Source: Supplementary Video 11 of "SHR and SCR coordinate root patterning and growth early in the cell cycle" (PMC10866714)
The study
The authors use long-term light sheet and confocal imaging of living Arabidopsis roots to follow the transcription factors SHORTROOT (SHR) and SCARECROW (SCR) in single nuclei, and ask how they relate to formative divisions (daughters with different fates) and proliferative divisions (daughters with similar fates).

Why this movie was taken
Most of the study uses an inducible SHR line; this one looks at native-promoter expression in roots with a wild-type phenotype (SHR:SHR-GFP SCR:SCR-mKATE2 UBQ10:H2B-CFP in shr2). It is a zoomed view of a growing root, light sheet, registered median longitudinal slices. Left panel: merge; middle: SHR-GFP (green); right: SCR-mKATE2 (magenta). H2B-CFP (blue/cyan) marks nuclei. The white box appears to mark the followed cell, from the cortex-endodermal initial (CEI) and its daughter (CEID); the caption does not explain the box. Clock is h:min:s, 00:17:24 to 35:02:24, 140 frames, 15 min apart. Scale bar length is not stated.

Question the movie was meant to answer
How do nuclear SHR and SCR levels behave over time in the CEI and CEID, including around any cell divisions?

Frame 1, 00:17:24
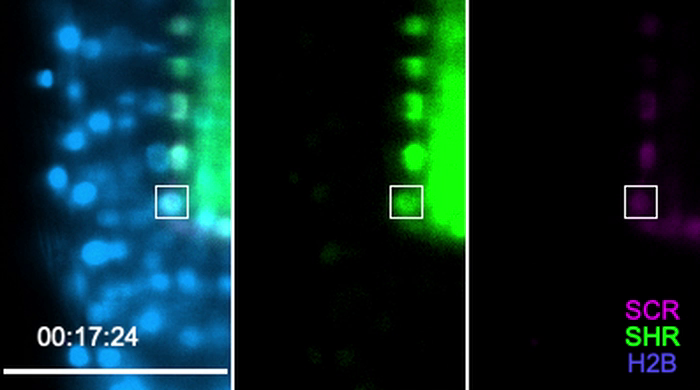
The stem cell niche of this root is producing ground tissue, the cortex and endodermis that wrap around the vascular stele. From other work, SHR is made in the stele and moves one cell layer outward, where SCR binds it and holds it in the nucleus. Together they sustain SCR expression and activate cell-cycle genes such as CYCLIN D6;1. The CEI normally divides across the root axis to renew itself and release a daughter, the CEID, which then divides lengthwise into inner endodermis and outer cortex. The movie asks how much SHR and SCR a nucleus holds before and after such divisions.

Here the stele is filled with SHR-GFP (saturated, so its level cannot be read), and the adjoining endodermal file carries SHR in discrete nuclei, as expected for trapped protein. The same nuclei contain weaker SCR, which continues below the boxed cell toward the probable quiescent centre. The boxed cell, at the base of the file, is probably the CEI: it has one rounded, undivided nucleus with both proteins, but less SHR than the endodermal nucleus just above. Beside that neighbour lies a nucleus with H2B but almost no SHR, probably cortex, suggesting an earlier formative division had already separated the two fates.

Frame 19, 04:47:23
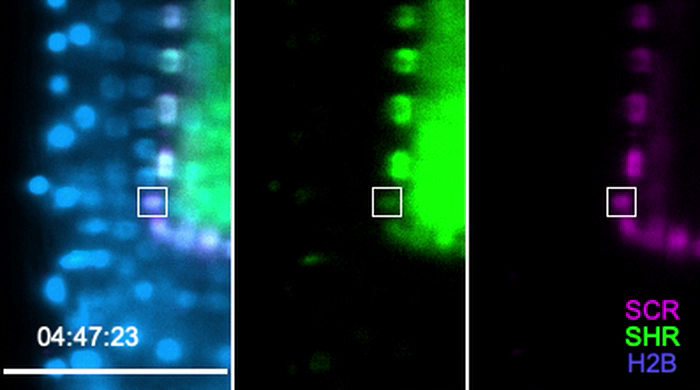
The CEI has divided across the root axis, renewing itself and releasing a CEID. Its nucleus stayed round until about 03:32; at 03:47 its H2B had condensed into a plate, and by 04:02 two flat plates were stacked along the axis, as in late mitosis. By 04:47 the boxed upper daughter, presumably the CEID, has a compact nucleus, and its sister lies below, next to the quiescent centre.

SCR roughly doubled in the CEI before division, though it also rose in neighbouring nuclei, so part of this may be tissue-wide or optical. SHR instead fell by about a third over the same three hours. Both lost their nuclear concentration during mitosis, probably as the nuclear envelope broke down. SCR is already back in the CEID nucleus, while SHR stands at only about 40% of the level its mother started with; SHR must be resupplied from the stele, whereas SCR is made locally, which may explain the difference.

Two neighbouring cortex cells also divided transversely, at 00:47–01:02 and 02:02–02:17, with almost no SHR, so proliferative division there probably needs little of it.

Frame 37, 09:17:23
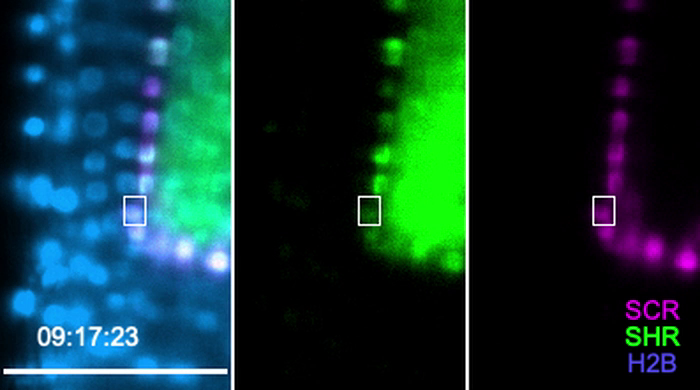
Two established endodermal cells above the CEID divide across the root axis, lengthening their file without adding a layer. The second cell up goes first: at 07:47 it has lost nuclear SHR and SCR around a thin, transverse plate of H2B, at 08:02 two plates lie apart, and by 08:32 there are two stacked daughter nuclei. At 09:17 these hold plenty of SCR but much less SHR than their mother, repeating the imbalance seen after the CEI division and fitting slower SHR resupply.

The cell next to the CEID entered this interval with high SHR, yet it forms a transverse plate at 08:47 and has two separated nuclei along the axis by 09:17. High SHR is therefore not enough to force a lengthwise division; cell-cycle stage or competence probably matters as well. This newer pair already shows more SHR than the older one. Its mitotic plates carried almost no SHR signal, so leakage from compact chromatin is a poor explanation and resupply probably differs in speed between cells.

The CEID itself remains undivided about five hours after birth. It retains SCR, and its SHR stays low but distinct from its surroundings, so it has neither visibly restored SHR nor begun its formative division.

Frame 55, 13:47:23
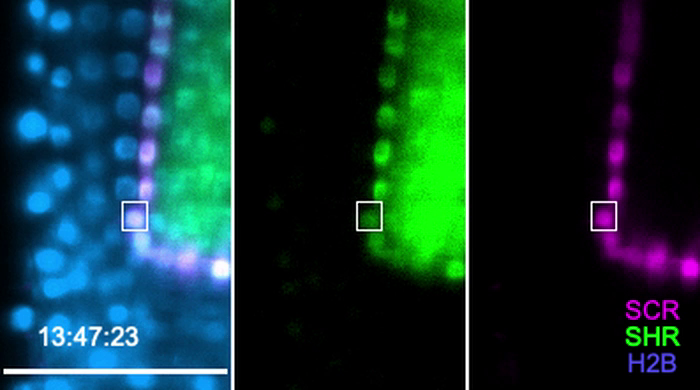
The CEID is still in interphase, nearly ten hours after birth, and it has gained both proteins modestly. Its single rounded nucleus holds more SCR than at 09:17, most clearly by 13:47. Its SHR also stepped up by about a quarter near 10:45 and stayed there to 13:47, a small rise seven to ten hours after birth that still leaves it well below the endodermal nuclei above. Because outer-layer nuclei look different at 13:47, a small focal shift may exaggerate the last SCR step.

The two endodermal sisters born near 08:02 refill with SHR unequally: the lower one approaches its CEID-side neighbours, whereas the upper one, nearly empty around 10:00, has regained only a little. Gradual resupply from the stele would explain the first; the difference between sisters facing the same stele suggests that uptake or retention varies from cell to cell.

Farther up the file, an endodermal cell kept a large, SHR-rich nucleus until 13:02, then divided transversely: a plate at 13:17 separates by 13:32, and by 13:47 two stacked nuclei lie within diffuse SCR, which has not yet reconcentrated. Again, high SHR accompanied a proliferative division.

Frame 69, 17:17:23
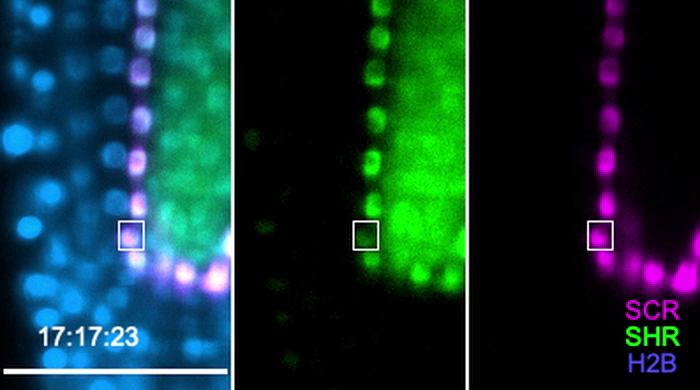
The CEID is still paused in interphase about 13 hours after its birth. Its SCR has kept climbing and is now roughly a quarter to a third above its level near 14:00, so the earlier rise was not just focal drift. Its SHR did the opposite: the small rise ended at about 14:00, and the nucleus has returned to a low level, less than half that of the endodermal nucleus above. The two proteins therefore do not rise together here. The single rounded nucleus lies outward of the endodermal file, between the endodermal and cortical nuclei, as expected for a cell still spanning the width its formative division would split.

The endodermal cells just above continue to refill with SHR, now ringing a darker centre that is probably the nucleolus. Given that they too border the stele, the CEID's shortage more likely reflects its own uptake, retention or turnover than a lack of supply nearby.

Farther up, the daughters born around 13:47 had reconcentrated SCR in their nuclei by 14:17, within about half an hour. No further endodermal division is evident; instead, the nuclei spread apart by roughly 15% as the cells elongate. Brighter SCR around the quiescent centre appears abruptly, so it may be a focal shift.

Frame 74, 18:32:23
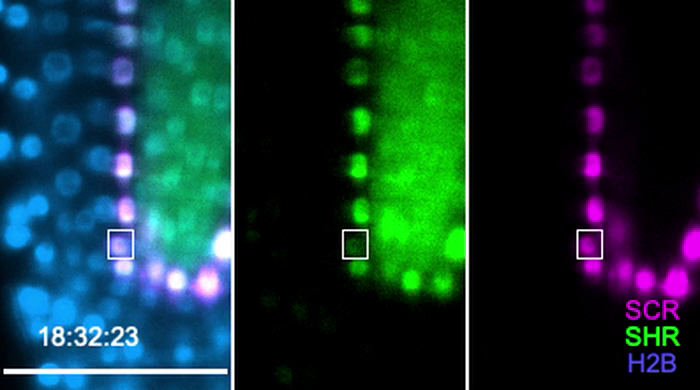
The CEID is still undivided about 14 hours after birth, and its SCR has dropped by about a fifth between 18:17 and 18:32, to well below its peak near 17:00. Its SHR, already low, slips slightly as well. Such a quick joint decrease could be turnover, but partial loss of focus is likely to contribute, since outer-layer nuclei also change appearance from 18:02.

Nearby layers are dividing with no detectable SHR or SCR. Outward of the CEID, beyond the cortex, an outer-layer cell, probably an epidermis/lateral root cap initial, aligns its H2B into a thin plate parallel to the root axis at 18:02; at 18:17 two plates lie side by side, and by 18:32 two rounded daughter nuclei do. This is a completed layer-adding division, so the geometry of a formative division can be produced here without this pair. Farther up, a probable cortex cell forms a transverse plate at 18:17, consistent with proliferation along its file.

The endodermal file shows no division. One large nucleus, fourth above the CEID and the SHR-poor upper sister born near 08:02, loses about a third of its SHR, together with some SCR, while those below it remain bright, so levels still differ from cell to cell.

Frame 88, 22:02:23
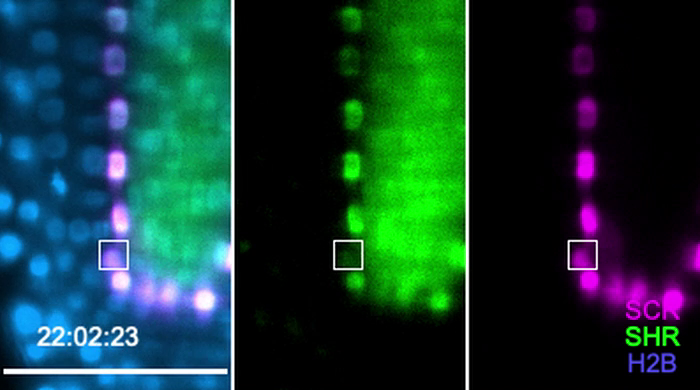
The CEID is still undivided about 18 hours after birth. Its SCR stays moderate, below that of the CEI and the endodermal cell above, so the decrease near 18:30 was more than a brief focal shift. SHR remains low but present: the CEI nucleus below holds about twice as much, and the endodermal nucleus above about three times, although all lie close to the SHR-rich stele. This again points to weak uptake or retention, or rapid turnover.

The layers outward are growing instead. Beside the first endodermal nucleus above the CEID, a cortex cell forms a transverse H2B plate at 21:32, and by 22:02 two faint nuclei stacked there are probably its daughters. Farther up, another cortex cell shows two separating plates at 21:32. In the next layer out, probably epidermis, two cells were in transverse mitosis at 19:02, and at 22:02 a cell lower down aligns its plate parallel to the root axis, a second division oriented to put daughters side by side. None has detectable SHR or SCR, strengthening the case that divisions outside the endodermis, whether file-lengthening or layer-adding, need little of either.

The nearby endodermal cells show no division; their nuclei move roughly 10–15% farther apart, consistent with elongation, and mostly retain both proteins.

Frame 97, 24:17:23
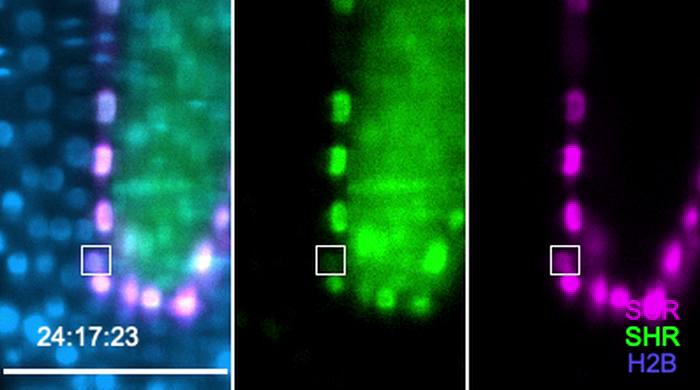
The fourth endodermal cell above the CEID is dividing across the root axis even though it holds little SHR. This is the nucleus that had dimmed by about 18:30. It stayed large, single and low in SHR and SCR until 23:47, lost both from its nucleus at 24:02, and at 24:17 shows two thin, transverse H2B plates separated along the file, as in anaphase or telophase, with weak SCR spread through the cell. Before mitosis its SHR was about as low as the CEID's and its SCR about half as high. Earlier endodermal divisions followed high SHR, so proliferative division here seems possible across a wide range of levels.

Beside it, a cortex cell separates its plates between 24:02 and 24:17, and at the outer edge of the root another cell, probably lateral root cap, shows paired transverse plates at 24:17, both without detectable SHR or SCR. Such near-simultaneous mitoses might reflect a shared growth cue or chance.

The CEID remains undivided about 20 hours after birth. Its broad, rounded nucleus has lost roughly a quarter of its SCR since 22:02 and keeps only low SHR, while the CEI below and endodermal cell above stay much richer in both. The CEID shows no sign of building toward its formative division.

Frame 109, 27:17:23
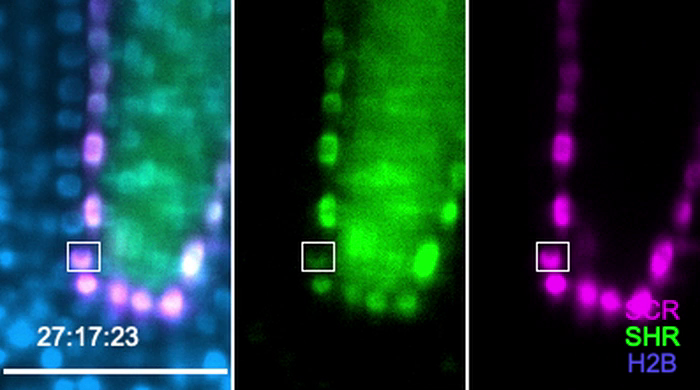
The CEID is accumulating SCR again, about 23 hours after birth, reversing its long decline. Its SCR climbs from 24:32, is about 50% higher by 25:47 and holds through 27:17. SCR in the CEI and nearest endodermal nuclei is too bright to serve as a comparison, and outer layers blur near 25:02, so focus may contribute to the early part, but the increase lasts. SHR stays at its usual low level, distinct from the darker surroundings, so SCR, which is made locally, can build up without a matching rise in SHR. From 26:17 the SCR lies in a broad crescent, perhaps because the nucleolus excludes it or the nucleus has changed shape. This could precede a formative division, but separate daughter nuclei are not resolved.

The third endodermal cell above the CEID, by contrast, divided transversely from a high-SHR state. At 25:02 it had lost nuclear SHR around a transverse plate and its SCR had become diffuse; the plates are apart at 25:17, and two stacked nuclei form by 25:32 and slowly regain SHR. It is the SHR-rich sister of the SHR-poor cell that divided at 24:17, so two sisters with different SHR entered mitosis within about an hour of each other. Outward of the file, a probable cortex cell forms a plate at 26:17 and separates it along the axis by 26:32 without either protein, again consistent with SHR-independent proliferation.

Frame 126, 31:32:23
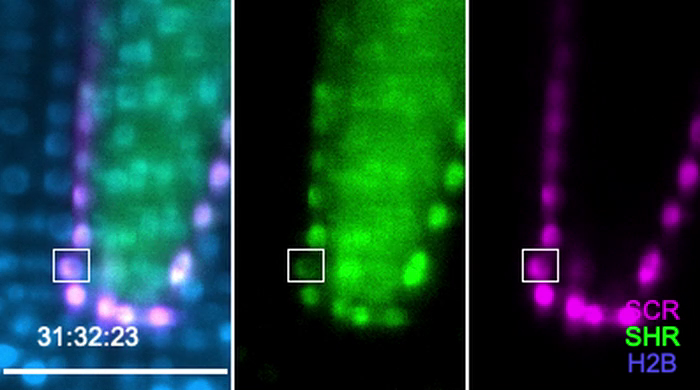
The two endodermal cells above the CEID divide one after the other while the CEID still waits. The nearer one held high SHR and SCR until 29:17. At 29:32 its nuclear SHR is gone around a transverse H2B plate and SCR fills the cell; the plates are apart at 29:47, and by 30:17 two small nuclei lie stacked along the axis: another proliferative division from a high-SHR state. These daughters recover SCR first and by 31:17 have regained perhaps two thirds of the earlier SHR. Their upper neighbour, also rich in both proteins, forms its plate with SCR dispersed at 30:47, and by 31:32 two stacked daughter nuclei have appeared there too.

The CEID remains a single cell about 27 hours after birth. Its SCR forms a crescent around a darker interior, more consistent with nucleolar exclusion than with splitting, and weakens somewhat by 30:47. Its SHR stays low and steady but several times brighter than the gap above the nucleus, with no peak.

Across the stele, the lowest SHR-rich ground-tissue nucleus develops a faint diagonal gap at 31:32; this might reflect early division or internal nuclear structure.

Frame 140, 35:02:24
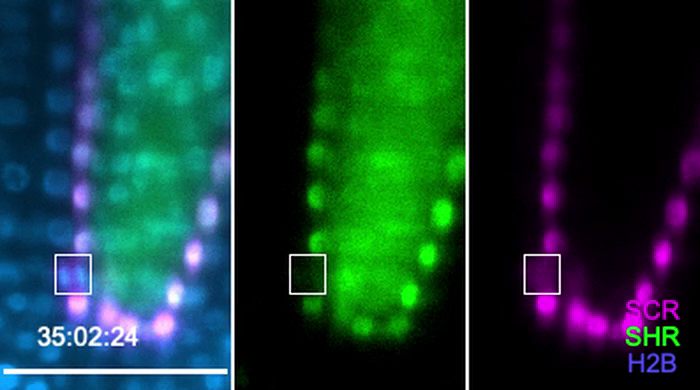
The CEID is finally making its formative division, about 31 hours after birth. Its nucleus was still single and rounded at 34:32, with moderate, slightly fading SCR and low but discrete SHR. At 34:47 its H2B is compact and SCR has left the nucleus; by 35:02 two plates lie side by side, parallel to the root axis, as in anaphase or telophase, with SCR spread through the cell and SHR no longer concentrated anywhere. This orientation predicts an inner endodermal and an outer cortex daughter, though the movie ends before their fates appear. The division followed many hours of low SHR without a late peak, while SHR-rich endodermal neighbours divided transversely. Low SHR is evidently sufficient here, probably with cell-cycle or positional cues, although this does not show SHR is dispensable. An endodermal cell with similarly low SHR divided transversely at 24:17, so SHR level before mitosis does not by itself set the orientation.

Across the stele, the SHR-rich cell beside the quiescent centre disperses both proteins around an H2B plate at 31:47, separates it along the file at 32:02 and has two nuclei with strong SHR by 32:47, so post-mitotic resupply is not always slow. It may be a CEI, but nuclei without SCR sit just outward of both daughters, like cortex, so it is more likely the lowest endodermal cell. The endodermal daughters above the CEID also refill.

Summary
Ground-tissue stem cells combine SCR made in their own layer with SHR arriving from the stele; other work shows that SCR binds SHR and holds it in the nucleus, and that the pair activates CYCLIN D6;1 (PMC4946880, PMC10095808). At 00:17 the CEI nucleus held both proteins, with less SHR than the endodermal cell above. SCR roughly doubled and SHR fell by about a third until the CEI divided transversely at 03:47–04:02, releasing the CEID. The CEID regained SCR by 04:47, but its SHR settled near 40% of the CEI's starting level and stayed low for about 31 hours, clearly above its surroundings and with one modest rise (10:45–13:47). SCR climbed to a peak near 17:00, dropped at about 18:30, was lowest at 24:17, recovered by 25:47, then faded after 30:00. At 35:02 the CEID's H2B plates lay side by side along the root axis, the geometry of a formative division. Meanwhile endodermal neighbours lengthened their file by transverse divisions (plates near 07:47, 08:47, 13:17, 25:02, 29:32 and 30:47), mostly from high SHR, and near 24:02–24:17 from low SHR. Cortex cells divided transversely without detectable SHR or SCR, and probable epidermal or root-cap initials made layer-adding divisions (18:02, 22:02) without either. Nuclear SHR and SCR dispersed at mitosis and returned afterwards, with SCR usually first.

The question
The movie answers this partly. In the CEI, SHR was high but falling while SCR rose before the transverse division (00:17 to 03:32). In the CEID, SHR stayed low but measurable; its only rise was about a quarter, seven to ten hours after birth, more than 20 hours before mitosis. SCR moved largely independently at moderate to high levels (peaks near 17:00 and 26:00–30:00). The cell then divided formatively at 35:02. Low SHR with SCR present thus sufficed here, and high SHR did not impose a formative division on endodermal neighbours. The limits are one CEID, glow from the stele beside it, SCR near the display ceiling at its peaks, some focal drift, an SHR signal that dims through the stele late in the movie, and an ending before daughter fates appear. Whether the small early SHR rise matters, or the cell was committed at an unmarked cell-cycle stage, cannot be told. An early SHR pulse cannot be tested in the CEI, whose previous division was not filmed.

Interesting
Two endodermal sisters born near 08:02 refilled with SHR very differently, yet both divided transversely after about 16 (SHR-poor) and 17 hours (SHR-rich), at 24:17 and 25:17. Timing and orientation there seem insensitive to how much SHR accumulates before mitosis; SHR just after birth might matter more. Confidence is moderate, from one pair. Photobleaching or degrading SHR in one sister at defined cell-cycle stages would test this.

CEID SCR rose after 24:17 without a matching SHR rise. SCR may respond to low SHR, its own feedback or cell-cycle stage. Confidence is moderate, because focus varies. A SCR transcriptional reporter combined with a cell-cycle marker, and rapid SHR depletion, would separate these.

The CEID took about 31 hours to divide, whereas the daughters of the endodermal cell beside it took about 21–22 hours and the sisters one cell farther up 16–17. The cycle therefore lengthens toward the quiescent centre rather than simply with falling SHR: the SHR-rich pair was slower than the SHR-poor cell above it. Proximity to the centre, cell size or competence could set the pace. Confidence is low, from one file. Tracking many files with cell-cycle and membrane markers, with SHR induced at defined stages, would test this.

